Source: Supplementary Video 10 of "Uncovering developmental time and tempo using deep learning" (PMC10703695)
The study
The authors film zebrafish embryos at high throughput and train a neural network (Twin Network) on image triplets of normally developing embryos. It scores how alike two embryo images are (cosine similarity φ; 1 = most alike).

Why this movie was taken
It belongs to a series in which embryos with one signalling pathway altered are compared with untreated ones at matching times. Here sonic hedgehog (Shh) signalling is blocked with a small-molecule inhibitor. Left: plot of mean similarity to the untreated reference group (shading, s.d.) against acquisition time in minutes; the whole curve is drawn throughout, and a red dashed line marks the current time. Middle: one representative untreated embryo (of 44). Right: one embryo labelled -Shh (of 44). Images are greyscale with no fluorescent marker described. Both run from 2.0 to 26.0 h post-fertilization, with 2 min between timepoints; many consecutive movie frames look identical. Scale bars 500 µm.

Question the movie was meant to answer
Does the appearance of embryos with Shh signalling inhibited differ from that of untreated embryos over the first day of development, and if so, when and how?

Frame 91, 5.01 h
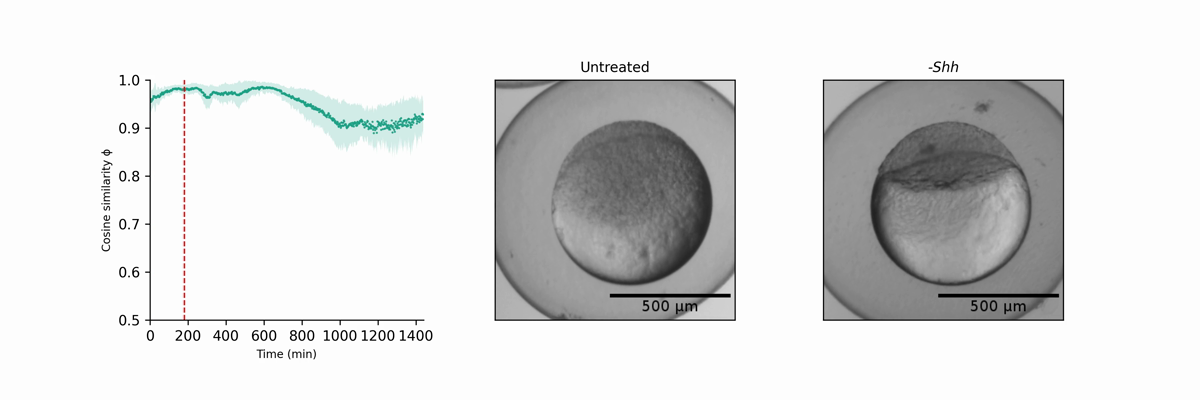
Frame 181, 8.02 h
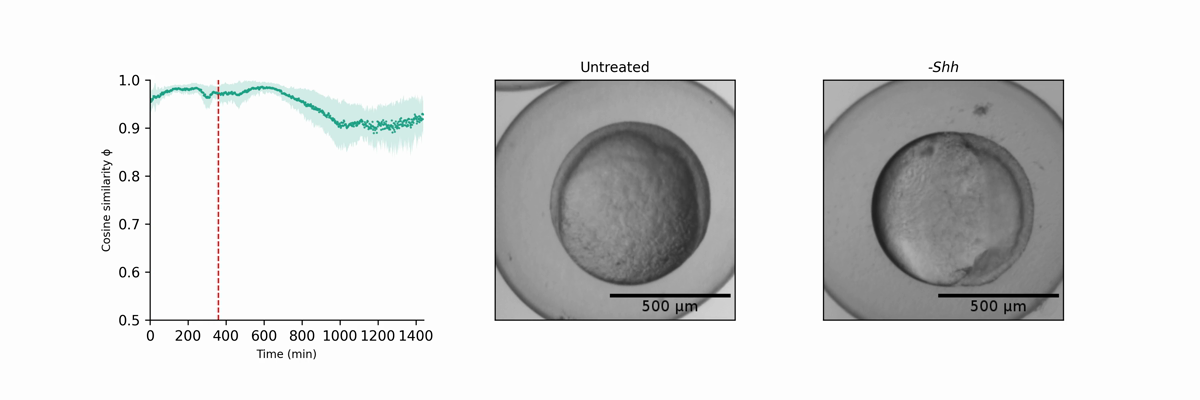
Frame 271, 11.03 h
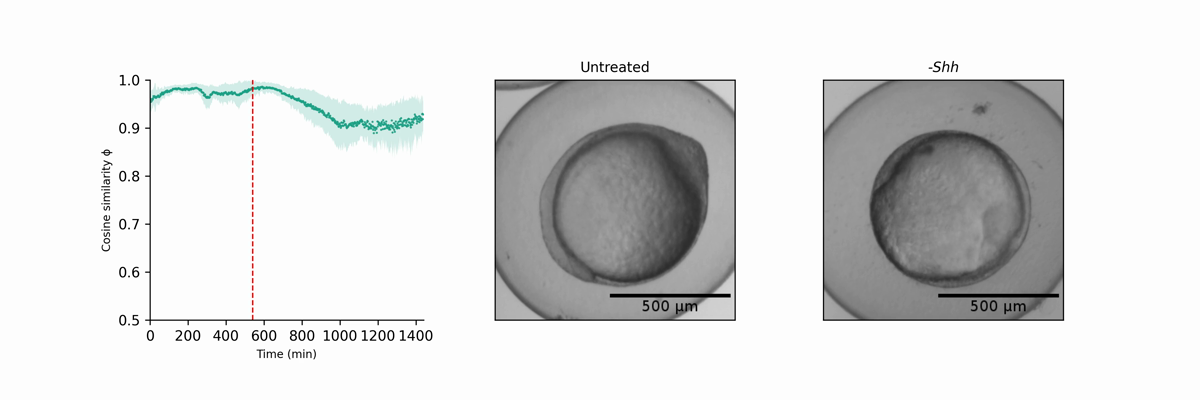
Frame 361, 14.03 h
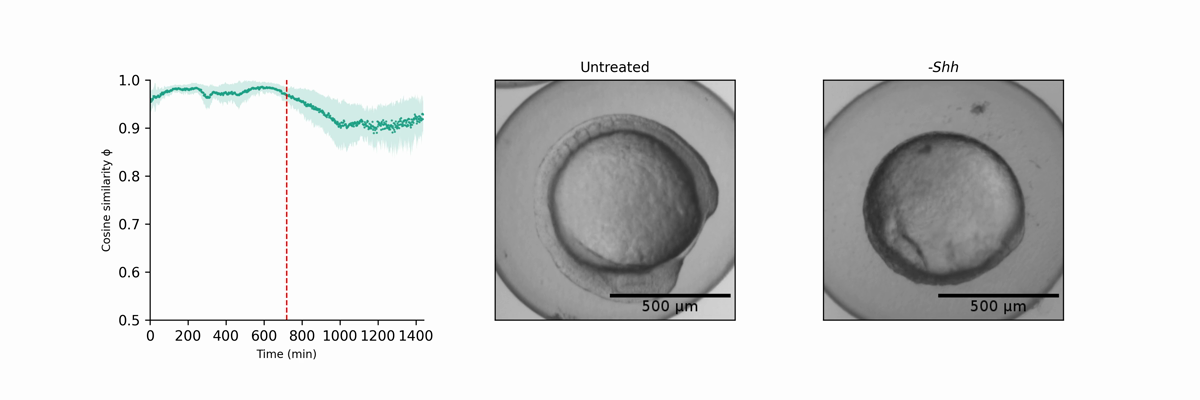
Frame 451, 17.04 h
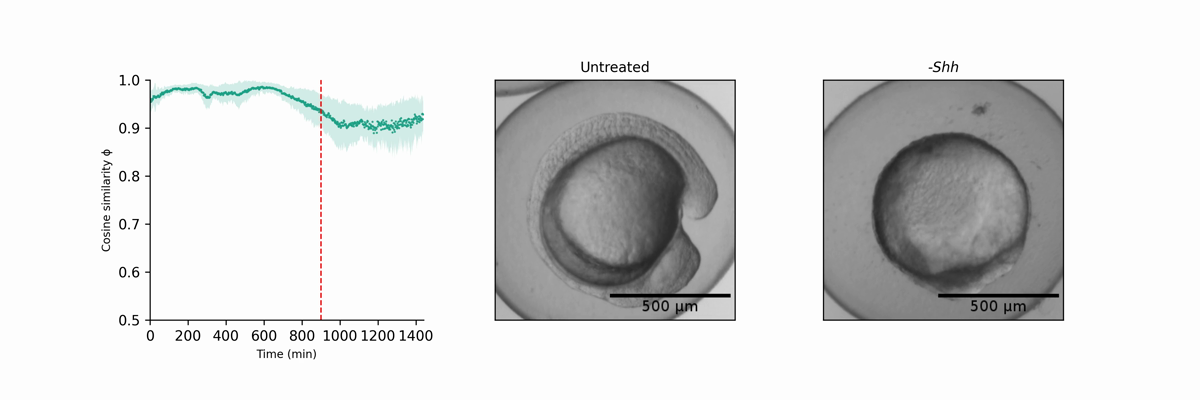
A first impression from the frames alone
The representative treated embryo shows no readable axis while group similarity is at its peak. Seen: from about 9 to 13.6 h the -Shh embryo has a one-sided and then closed rim, with no head rudiment, tailbud or somite row in profile. The untreated embryo shows head and tail swellings by 10.9 h and somites by 13 h. Over the same interval mean similarity is at or near its maximum, about 0.98. Inference: either the network tolerates orientation so well that an end-on axis scores as similar, or this embryo is abnormal or late before the group diverges and does not represent it. Either answer changes how the 13.5 h divergence time should be read.

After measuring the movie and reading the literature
Embryo lacks axis bulges while group similarity peaks
At 11 to 12 hours one displayed drug-treated zebrafish embryo has no head or tail bulge, although all 15 normal siblings in another movie do, while its group's mean similarity to normal is near its peak; this embryo's own score is not given, so whether the network misses the defect is untested.

Two limits come first. No individual similarity score is available, and the network cannot be run on rotated embryos. What follows concerns one displayed -Shh embryo and group means.

A normal zebrafish embryo shows head and tail bulges by about 11 h and somites by 13 h. The displayed -Shh embryo has an uneven rim at 8-11 h and then a nearly round outline with no bulge or somite row in profile to 13.6 h. Is it simply turned end-on? In the untreated sibling movie 15 of 15 normal embryos have a bulge at 11 h, and none of 15 is as smooth as this one at 11 or 12 h. My earlier sibling numbers came from misplaced crops and are withdrawn. Three results go the other way: at 9 h this embryo is more uneven than 14 of 15 siblings, at 13 h one sibling is as smooth by number, and at the loosest threshold two are, probably through a failed mask. The later course agrees with real abnormality: head and tail protrude only at about 18-19 h, the yolk is pinched at 20-21 h, and the body stays stubby. The cause is untested.

The curve is only partly as described. Mean similarity is 0.971-0.973 at 9-10 h and peaks at 0.983-0.986 around 11-12.7 h. The paper's Fig. 4f, omitted from the movie, has P<0.01 mostly from about 8.3 to 11 h, near threshold over the peak, then lower again. The group does not first diverge at 13.5 h.

A compressed scale is a further explanation. In 3 of 3 other treatment movies the mean is 0.983-0.988 at 600 min while the displayed embryo looks abnormal, and severe BMP groups sit near 0.99 at 500 min. But a compressed mean is not a blind test: -BMP becomes significant from about 600 min and -Shh is significant at 430-540 min. I therefore do not claim that the network misses this embryo; it may score low inside a high mean.

Whether it represents the other 43 cannot be told. Its uneven rim and pinched yolk are not the somite and eye defects by which the parent dataset describes -Shh, so an outlier or non-specific damage remains close to even.

The paper plots the ingredients. What is left is a caution: do not read onset from the mean curve or from one example. Individual traces scaled by untreated spread would decide it.

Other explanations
A. End-on view of a normal axis. For: parent data have random orientations; only 15 siblings counted; 1/15 as smooth at 13 h. Against: 0/15 at 11-12 h, 15/15 bulges by eye, later malformation. 0.1.
B. Outlier or non-specific damage scoring low inside a high mean. For: uneven rim and pinched yolk are not the somite/eye defects that define -Shh; about 1% of embryos fail spontaneously. Against: unspecific phenotypes were excluded from the parent set as Cut; the group deviates early. 0.45, compatible with (1).
C. Pure delay. For: protrusion about 8 h late. Against: malformed at 21-26 h. 0.1 as sole cause.
D. Frame or display artefact. Against: moving, unrepeated frames. <0.02.

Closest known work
PMC10703695 (source; passages opened): plots high mean phi for severe groups near 500 min and early -Shh P values. Left: pairing of a visibly axis-less -Shh embryo with the peak was not found stated in what I read.
PMC10250202 (EmbryoNet; passages opened), nearest separate paper: same parent data; cyclopamine from the 4-cell stage in its -Shh movie; EmbryoNet-Prime detects Nodal loss at the beginning of gastrulation and most others incl. -Shh on average 2-3 h earlier than humans. Differs: supervised classifier, no similarity curve.
PMC10602791 (KimmelNet; opening in search only): delay from age prediction. PMC3798184 (opening only): ethanol epiboly defects; vehicle here not established.

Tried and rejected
Outline masks first leaked into the scale bar and failed on pale -Nodal tissue; -Nodal left by eye. Sibling crops of checks were misplaced and clipped; a check also stopped with an error; all sibling numbers replaced by a check. In those bad crops siblings looked asymmetric even at 9 h, which is what exposed the fault. -PCP index contaminated by debris, judged by eye. First curve digitisation lost the top of the plot, redone. Individual phi and 3D rotation: not testable.

